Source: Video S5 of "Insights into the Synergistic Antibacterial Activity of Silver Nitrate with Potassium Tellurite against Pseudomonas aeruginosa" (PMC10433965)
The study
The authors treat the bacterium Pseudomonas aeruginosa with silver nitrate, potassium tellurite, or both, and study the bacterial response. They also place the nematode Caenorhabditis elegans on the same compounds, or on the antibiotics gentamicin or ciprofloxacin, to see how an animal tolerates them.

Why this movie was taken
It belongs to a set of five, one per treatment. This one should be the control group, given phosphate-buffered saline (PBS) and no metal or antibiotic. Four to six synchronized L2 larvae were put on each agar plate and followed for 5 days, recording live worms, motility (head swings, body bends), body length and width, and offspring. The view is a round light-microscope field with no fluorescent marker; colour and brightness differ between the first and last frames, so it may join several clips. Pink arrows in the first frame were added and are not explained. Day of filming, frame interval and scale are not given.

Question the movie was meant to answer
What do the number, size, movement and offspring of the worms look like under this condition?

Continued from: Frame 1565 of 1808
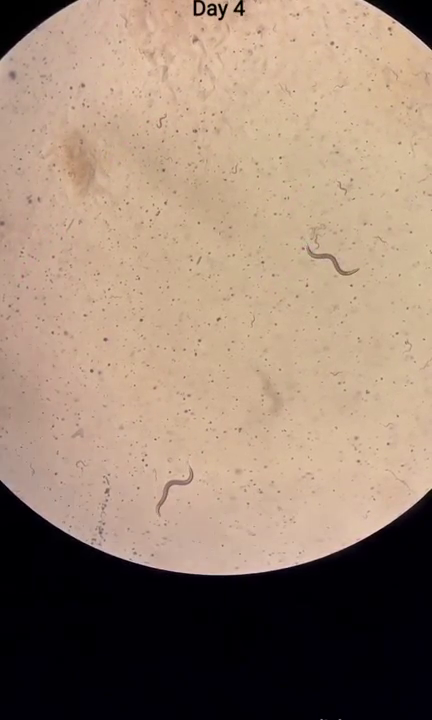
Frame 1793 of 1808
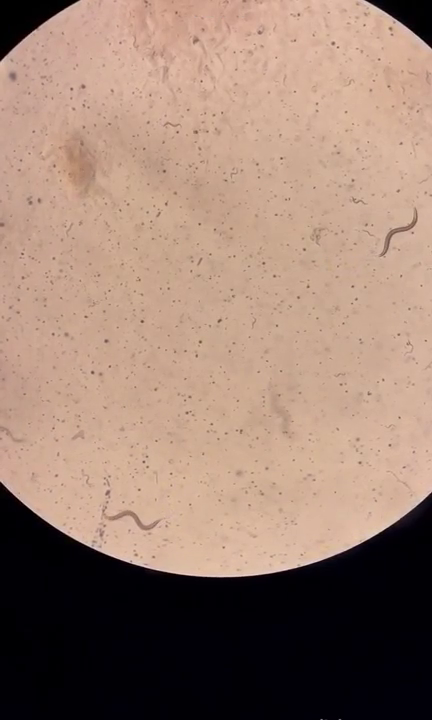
The founders are still crawling strongly on day 4, and about a dozen of the tiny bodies now act like living larvae, so this plate probably supports movement and reproduction together. The upper large worm travels about one body length toward the edge of the view, curving as it goes. The lower one swings its leading end one way, then the other, and turns roughly a right angle before advancing nearly a body length to the row of specks. The rest of its body follows that path, and its fine tail trails, as expected when neck muscles set the first bend and motor neurons pass it rearward.

The tiny bodies differ in activity: some re-bend on the spot, while several crawl by one or more of their own lengths, and a small tangle of them near the upper worm's old path writhes in place. Short, self-driven waves in so many bodies of similar size strengthen the reading of hatched larvae with working nerves and muscle. The blurred deeper worm also creeps on.

Another pale, wider body slides in at the left edge. If it is a founder, four would be present, as on day 1, but only part of it is visible and it could be an older larva.

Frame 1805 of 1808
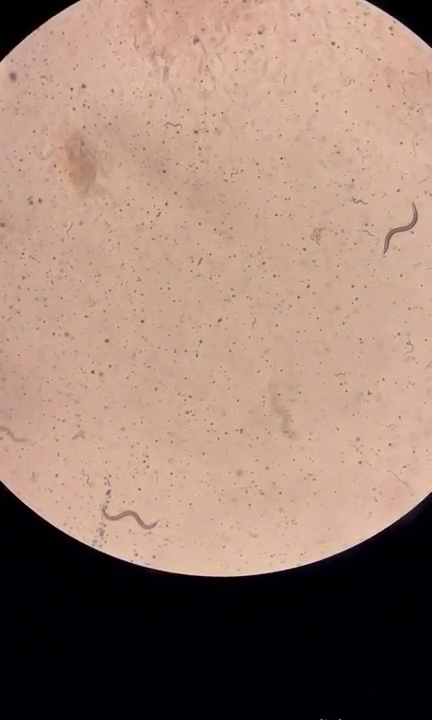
The two sharp large worms are still crawling forward on day 4, each completing only a small part of a body wave. The upper one slides about a tenth of its length relative to nearby specks, its tip curling slightly inward while its trailing end is drawn up behind. The lower one turns its leading tip up along the row of specks as its fine tail follows by somewhat less than a tenth of its length, probably neck muscle setting the next bend. Whether the specks are food or eggs is unresolved.

The pale body at the left edge slides a little farther in, so it is alive, but its stage remains uncertain. The deeper worm and the tiny larvae show no clear bending, which means little over so few frames.

Together, the clips support sustained motility and probable reproduction in the control. Growth and brood size stay unmeasured without a scale, and no day 5 label has appeared.

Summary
*Caenorhabditis elegans* crawls when motor neurons contract muscle on one side of the body while relaxing the other, so that bends travel along it and push against the agar. Feeding supports the larval moults, and hermaphrodites then breed by self-fertilization; neither feeding nor fertilization is resolved here.

On day 1 (frames 1–397), four small worms are visible; three crawl from early on, a fourth starts later, and one leaves the view. On day 2 (401–821), two clearly longer worms mostly re-bend in place and creep. On day 3 (825–1321), two worms lying side by side separate and crawl off in opposite directions, while a third moves toward the edge of the view. On day 4 (1337–1805), large worms crawl about a body length or more and turn, a third creeps out of focus, and tiny curved bodies about a quarter to a third as long appear. About a dozen bend or crawl, so they are very probably hatched larvae. This sequence fits growth to adulthood and reproduction, with the days joined from separate clips.

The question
The movie answers it partly. Movement is clearest: worms crawl on days 1, 3 and 4, at roughly 0.3–0.5 body lengths per 100 frames in the animals that could be followed, but on day 2 at only about 0.1 or less, with probable head swings (417–753). Visible numbers are four, two, three, and then at least three large worms on day 4, possibly four; worms leave the view, so these are not survival counts. Apparent length roughly doubles from day 1 to day 2 and rises by about a quarter by day 3, but worms look a third shorter on day 4. The gentamicin movie shows a similar drop between the same days, so magnification probably changed and size is unmeasured. Offspring are very probable on day 4 (1337–1805), with about a dozen tiny moving bodies in view and none seen moving on days 2 or 3, but total brood size is unknown. Day 5 is not seen.

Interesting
1. The day 2 worms are much less active than on the other days (401–821). This could be dwelling on food, the quiet wakefulness described in L4 larvae (PMC3699835), or partial quiescence near a moult; their continued bending argues against full lethargus. Gentamicin-treated worms on day 2 also travel little but bend far more, so the low bending is not simply a day 2 effect. Confidence is low, with two animals and an unknown frame rate. Continuous tracking with pharyngeal pumping counts and a moulting reporter would separate these.

2. Two day 3 worms lie side by side, then leave in opposite directions (825–1189). A shared food patch, contact-triggered departure or chance would all explain it. The separation is certain, its cause is not. Many filmed encounters, compared with simulated random paths and with touch-insensitive mutants such as *mec-4*, would test it.

3. A large day 4 worm creeps while blurred, as nearby specks stay sharp (1337–1793). It may be burrowing, which would make surface counts miss live animals. Its different depth is fairly likely, burrowing less so. Focal stacks through the agar, repeated on firmer agar, would show whether worms enter it and how many counts overlook.

